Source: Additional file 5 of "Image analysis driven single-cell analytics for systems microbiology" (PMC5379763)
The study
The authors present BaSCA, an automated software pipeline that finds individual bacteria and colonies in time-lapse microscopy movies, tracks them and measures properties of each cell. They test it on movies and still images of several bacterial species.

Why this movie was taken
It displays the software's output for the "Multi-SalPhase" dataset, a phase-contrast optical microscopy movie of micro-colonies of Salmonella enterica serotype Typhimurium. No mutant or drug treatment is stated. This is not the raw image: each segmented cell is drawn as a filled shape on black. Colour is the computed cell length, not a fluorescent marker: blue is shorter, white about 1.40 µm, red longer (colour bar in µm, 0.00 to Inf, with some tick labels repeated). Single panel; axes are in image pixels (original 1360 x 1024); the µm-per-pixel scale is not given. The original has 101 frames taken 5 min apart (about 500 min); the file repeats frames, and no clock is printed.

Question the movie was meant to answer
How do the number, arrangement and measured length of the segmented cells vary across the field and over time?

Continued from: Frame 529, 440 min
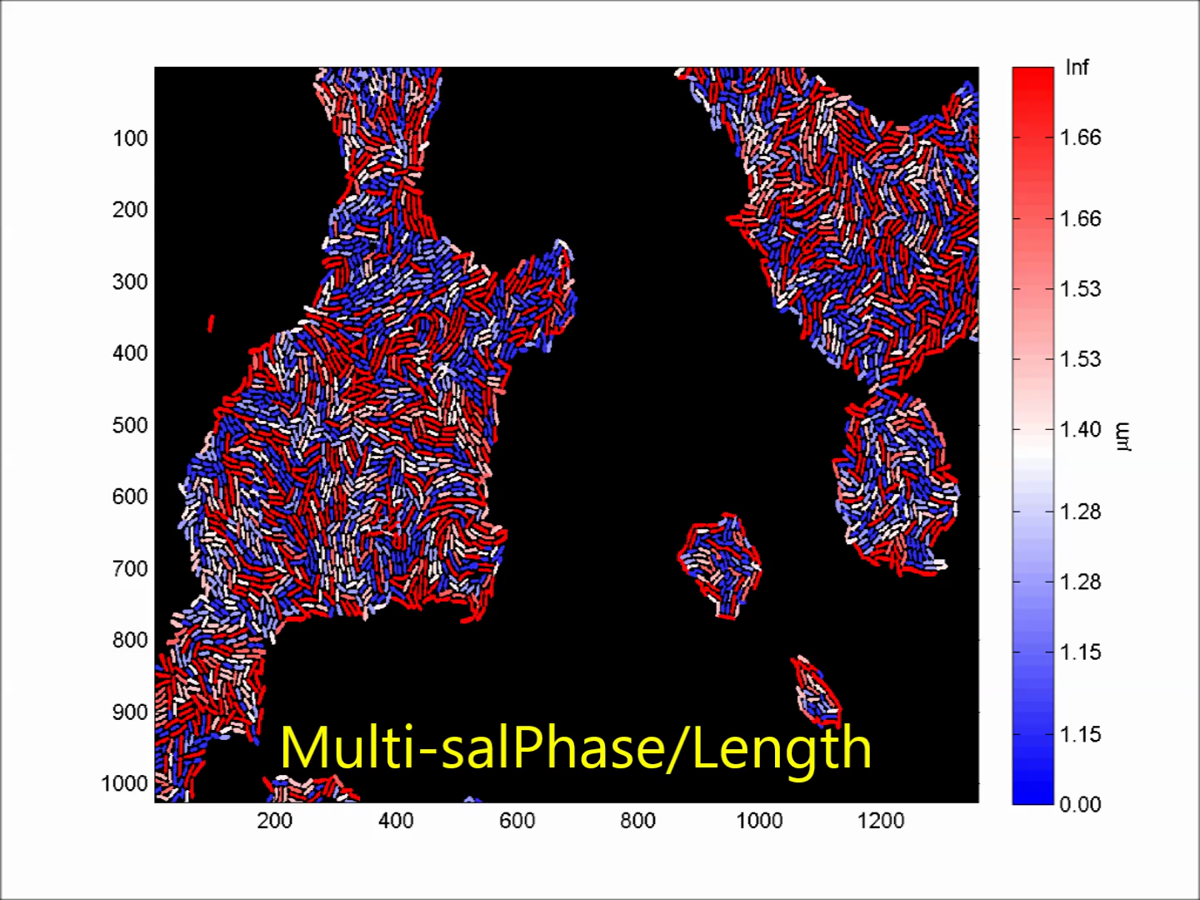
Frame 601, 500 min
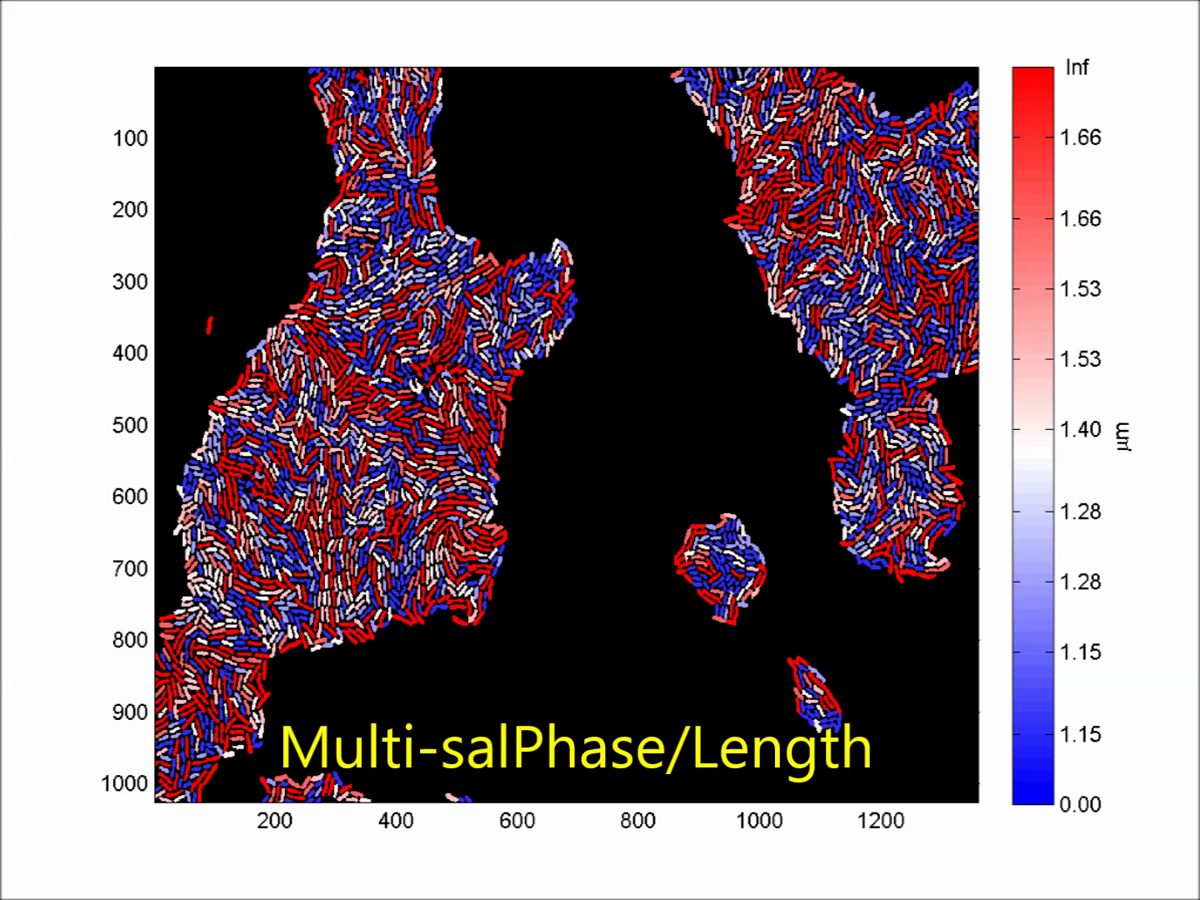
Growth has nearly stopped across the whole population, continuing the decline. Over 60 minutes, more than one former cycle, the two small separate colonies gained only roughly a tenth in area, as did the field as a whole, and most free edges hardly moved. Because small uncrowded colonies slowed as well as the large masses, the cause is probably shared, such as falling nutrients or oxygen, rather than packing pressure alone.

Some division continues on this reduced growth. Cells in the knob on the right of the central column shortened by about 470 min and have stayed mostly short, and short rods have also increased in the small colonies, consistent with reductive division as cells approach stationary phase. Along the left flank of the large mass, some of the shortest rods reached about 1.40 µm after 450 min, so a little elongation persists there. Across the field, the shares of short and long cells hardly change after about 450 min, as expected if elongation and division are both winding down.

Residual elongation has widened the bridge between the largest mass and the colony below, completing their fusion. Dark, blurred patches persist inside the large masses, so measured lengths there are less certain. The isolated rod keeps lengthening slowly but remains undivided.

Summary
Salmonella rods grow by elongation and divide at mid-cell. Sisters stay close on the surface, so each founder builds a micro-colony. About 21 unsynchronised founders lay apart at 0 min. They began slowly, most were elongating and some had divided by 65 min, and the leading lineages had about six to nine cells by 130 min. From about 90 to 195 min, covered area doubled every 42 minutes or so. Elongation then nearly stalled across the whole field from about 205 to 230 min while division continued, leaving shorter cells. Growth resumed more slowly, doubling in about 55 minutes, and weakened steadily: about 65 minutes by 325 min, about 70 from 325 to 375 min, and almost no expansion by 500 min.

Daughters slid alongside one another and crowded rods turned, probably through adhesion and growth pressure, filling colonies as aligned patches. Blocks of neighbouring cells divided nearly together, probably through inherited birth timing, and merging did not reset them. Founder spacing, starting size and early growth decided which lineages met. A few touched by 130 min, several clusters had merged by 325 min and large mixed masses formed by 375 min, while the smallest founder's colony stayed small.

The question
The movie answers this partly. Number and arrangement are clear: about 21 scattered rods (0 min) become small clusters (130 min), discrete colonies (260 min), merging colonies (375 min) and, estimated from covered area, roughly 3,500 cells, mostly in two large masses (500 min). Colony size varies strongly with founder size, early growth and merging.

Length is answered less well. It rises from mixed founders to mostly long rods at about 70 to 110 min, and then long cells become progressively less common. Short cells rise sharply during the stall near 220 to 230 min, partly recover, and increase again from about 400 min before levelling off. Patches of short and long cells alternate throughout. Lengths above 1.66 µm look alike, tick labels repeat, and segmentation errors or cells out of plane may affect crowded regions, so true distributions need the underlying measurements.

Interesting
1. Every colony nearly stopped expanding at about 205 to 230 min and then resumed, while cells kept dividing. That points to a brief shared disturbance acting on elongation. I am confident of the pause, not of its cause: temperature, oxygen and medium are all possible. A logged stage temperature and a repeat run with a deliberate short cooling or nutrient dip would test it.

2. Small colonies slowed at about the same time as large ones, although other colonies had grown quickly through similar sizes earlier. The slowing had begun by about 325 min, well before expansion stalled. That points to shared nutrient or oxygen loss over local crowding. I am fairly confident of the timing, less of the cause. Perfusing fresh medium, oxygen sensing and z-stacks would test it.

3. Of two rods that never grew early, one was taken into a neighbouring colony at about 360 to 365 min. The other stayed alone and undivided, yet lengthened by about a fifth, mostly after about 320 min, exceeding 1.66 µm at 500 min. It could be injured, dormant or leaving a very long lag. A viability dye, a growth-dilution reporter and fresh medium would separate these.

